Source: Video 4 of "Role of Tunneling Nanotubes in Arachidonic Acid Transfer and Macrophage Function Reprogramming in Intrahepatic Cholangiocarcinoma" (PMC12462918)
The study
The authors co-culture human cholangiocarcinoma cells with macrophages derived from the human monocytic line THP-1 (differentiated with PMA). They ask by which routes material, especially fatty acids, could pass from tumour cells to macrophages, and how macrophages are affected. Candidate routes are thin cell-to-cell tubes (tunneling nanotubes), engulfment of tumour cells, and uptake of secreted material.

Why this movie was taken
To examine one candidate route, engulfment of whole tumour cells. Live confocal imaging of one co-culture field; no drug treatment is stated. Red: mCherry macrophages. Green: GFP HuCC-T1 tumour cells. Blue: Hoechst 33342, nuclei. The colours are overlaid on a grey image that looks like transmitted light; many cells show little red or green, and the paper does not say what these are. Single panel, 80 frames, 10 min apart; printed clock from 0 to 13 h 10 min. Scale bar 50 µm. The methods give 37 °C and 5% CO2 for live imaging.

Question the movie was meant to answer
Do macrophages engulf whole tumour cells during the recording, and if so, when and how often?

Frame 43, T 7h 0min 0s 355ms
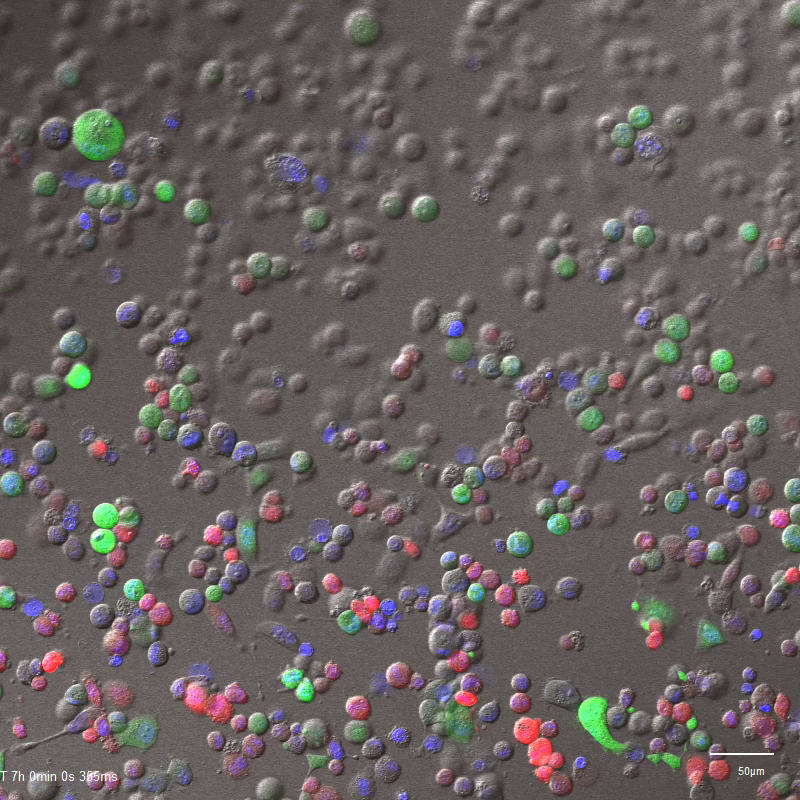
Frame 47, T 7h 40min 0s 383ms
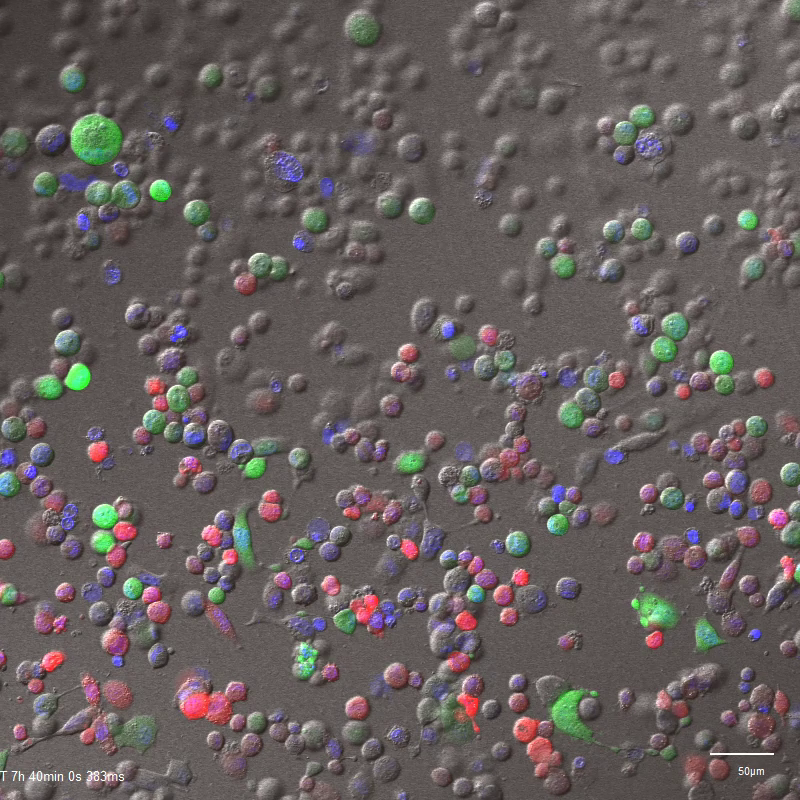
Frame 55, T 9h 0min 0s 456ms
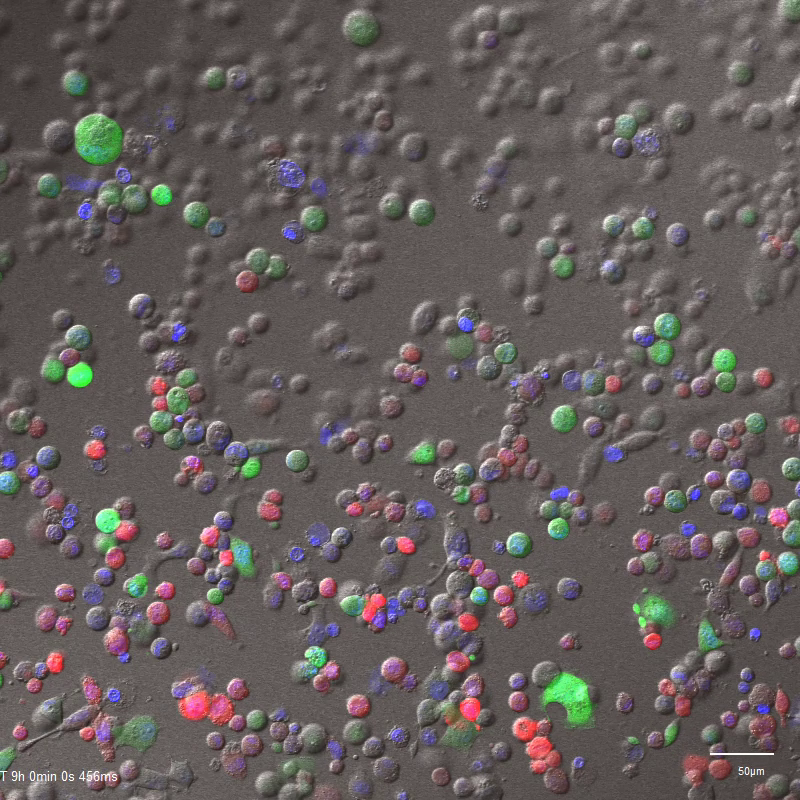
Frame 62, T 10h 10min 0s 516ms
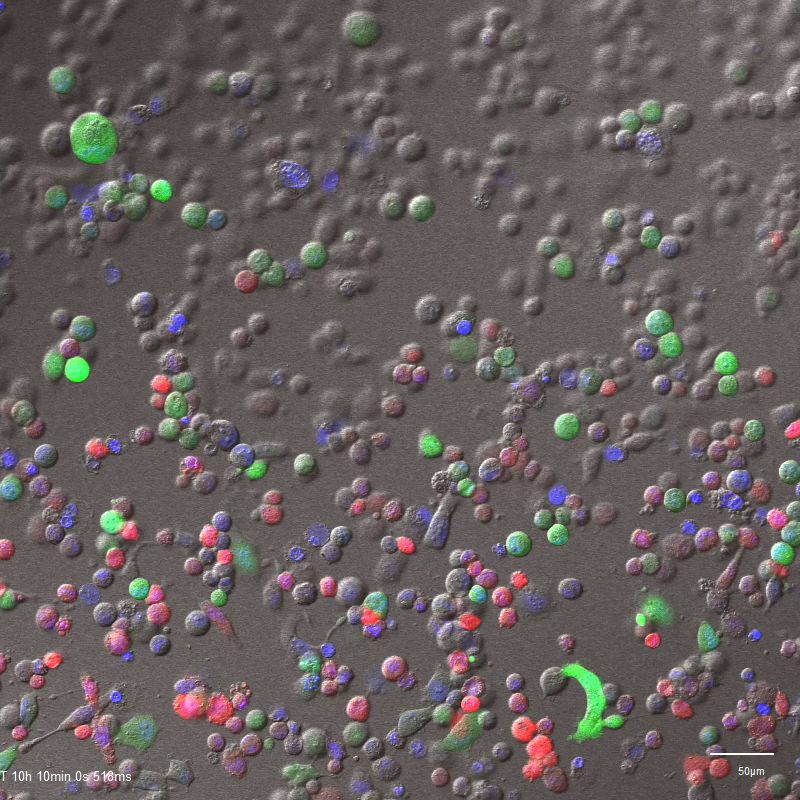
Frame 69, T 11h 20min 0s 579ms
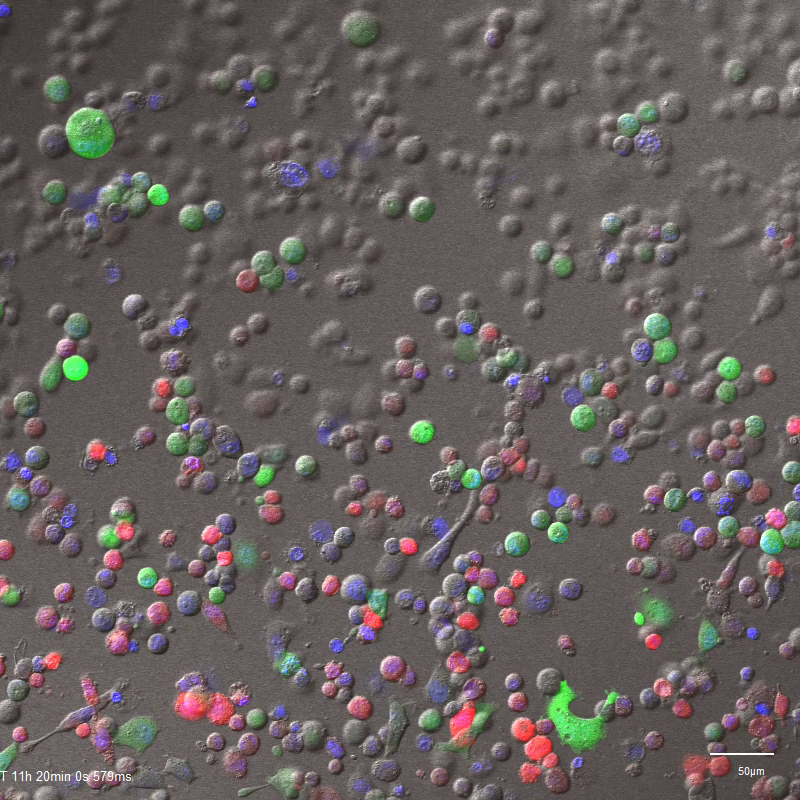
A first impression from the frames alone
A small bright GFP particle stays on or against a macrophage for about 6 h. The close-ups show a compact GFP speck, much smaller than a cell, beside the same mCherry macrophage from about frame 41 to the end. It shifts only slightly and its GFP is not clearly lost. The notes do not follow it. It could be a tumour-derived fragment captured at the surface, a piece in a non-acidic compartment, or debris stuck between cells. Acid quenches GFP, so persistence argues against rapid delivery to a lysosome. Particle uptake, not whole-cell engulfment, may be the relevant route here. Its origin and its inside/outside position are unknown.

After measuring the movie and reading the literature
Green speck leaves the red macrophage
One small green speck that seemed held by one red macrophage leaves it for more than two hours and moves over a neighbouring unlabelled cell before returning, so it does not show that the red macrophage kept a piece of tumour cell for six hours.

Three things cannot be tested in this merged, single-plane movie: what kind of cell the grey neighbour is, whether the speck is on or inside a cell, and where it came from. Everything below concerns one speck.

The speck is real. A compact green body about 4 um across comes into view over frames 38-42 beside a red cell in the vertical chain and can be followed in 40 of 40 frames from 41 to 80. It brightens in place, as something entering the focal plane would, and no source cell is visible. Its brightness fluctuates strongly without downward trend (rho 0.28, p 0.08).

The stated partner is wrong for the second half. The speck lies within 6 px of the red edge in 24 of 40 frames, 41-63 and 80. In the other 16 it is further away, and in 12 of 12 frames from 66 to 77 it is 9-13 um away. Between frames 63 and 69 it moved 10.5 um while the red cell moved about 1 um; it then came back by frame 80. This meets the first reader's own refutation criterion of moving independently of the macrophage.

While away, the speck is on or at the outline of a third, grey cell: in 12 of 12 frames 66-77 its centre is between 3.8 px inside and 1.6 px outside the fitted edge, with the speck masked during fitting. A speck-free template shows that cell shifting by no more than 3 px in either axis. The same fit failed in many earlier frames and in 78-79, so who carried the speck during frames 41-63 is unproven; a shadow seen by eye suggests the grey cell was already there. Transient contact with the red cell is possible.

A loosely attached fragment, bleb or piece of debris is the simplest account, inferred and not shown. A bleb of a dim tumour cell is also possible, since the grey cell has a faint green tint in some frames but none in 73-74. Because the speck's centre never lies within the red outline, its persistent GFP says nothing about lysosomal delivery in that cell.

Two other tracked green bodies were a bead on a strand from a spread tumour cell and a body resting on a non-red cell. The detector missed too much to give a frequency.

The paper uses this movie only to report no whole-cell engulfment, and Figs 1, 3, 5, 6 and 8, the text and the supplement do not show this speck. The other three movies use dyes and cannot test repetition. Macrophage uptake of small fragments is known (PMC12716991), but none is seen here. Interest is low.

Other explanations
1. Captured on the mCherry macrophage for the whole 6 h. For: gap 2-6 px in 24 of 40 frames. Against: 16 of 40 frames further away, up to 13 um. 0.03. Transient contact in 41-63 followed by transfer to the grey cell: ~0.25, not excluded.

2. Inside a non-acidic compartment of that macrophage. Against: centre outside the fitted red outline in 40 of 40 frames. 0.02; overlap in z is untested.

3. Bleb or inclusion belonging to the grey cell, if it is a dim GFP tumour cell. For: faint green tint (G-R -1.8 to -5.7, background -7 to -8, in frames 69-72, 76, 77). Against: no tint in 73-74 (-7.3, -7.2); bleed from the speck possible. ~0.3, within the main account.

4. Grey cell is a macrophage that lost mCherry. No evidence for or against. ~0.15, within the main account.

5. Held at the blue-grey upper neighbour; touches it at frames 68-69. 0.07.

6. Bleaching, focus, codec or duplicate-frame artefact. Focus dips at 51, 58, 65, 71, 80 affect brightness; no repeated frames; green only. 0.03.

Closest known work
Nearest paper opened: PMC12716991 (passages). Macrophages take small fragments of opsonised cells, more so at low target tension. Same: small pieces rather than whole cells. Differs: antibody opsonisation; here no bite or uptake is seen and the red macrophage does not keep the speck. Nothing is left as new.

Not opened, listings only: PMC7956485 and PMC12575305 (trogocytosis reviews); PMC6305758 (vesicles up to ~5 um); PMC11377571 (intact melanosomes passed between cells); PMC4207750 (EGFP still emits weakly near pH 6).

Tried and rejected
Source tracing: going backwards the speck fades in place in frames 42-38; no source cell seen.

Census of compact GFP specks: 3 tracks of at least 10 detections, and the target was caught only for frames 50-80, so sensitivity is poor and no frequency is claimed. Inspecting the other two corrected my first reading: one is a bead moving along a thin strand drawn out from a spread green tumour cell, the other a green body resting on a Hoechst-positive, non-red cell near that strand. So green bodies also rest on non-red cells, and tumour cells do leave beads on strands here; neither is shown to be the source of this speck.

Circle fit over frames 45-65 and 78-79: unstable, rejected there.

First template for the grey cell included the speck; repeated without it, largest shift 3 px rather than 2 px.

Chance contact: 13-16% of rough cell-covered non-red area is within 5 px of an mCherry mask; this is area, not a test of significance.

Colour of the grey cell: ambiguous.

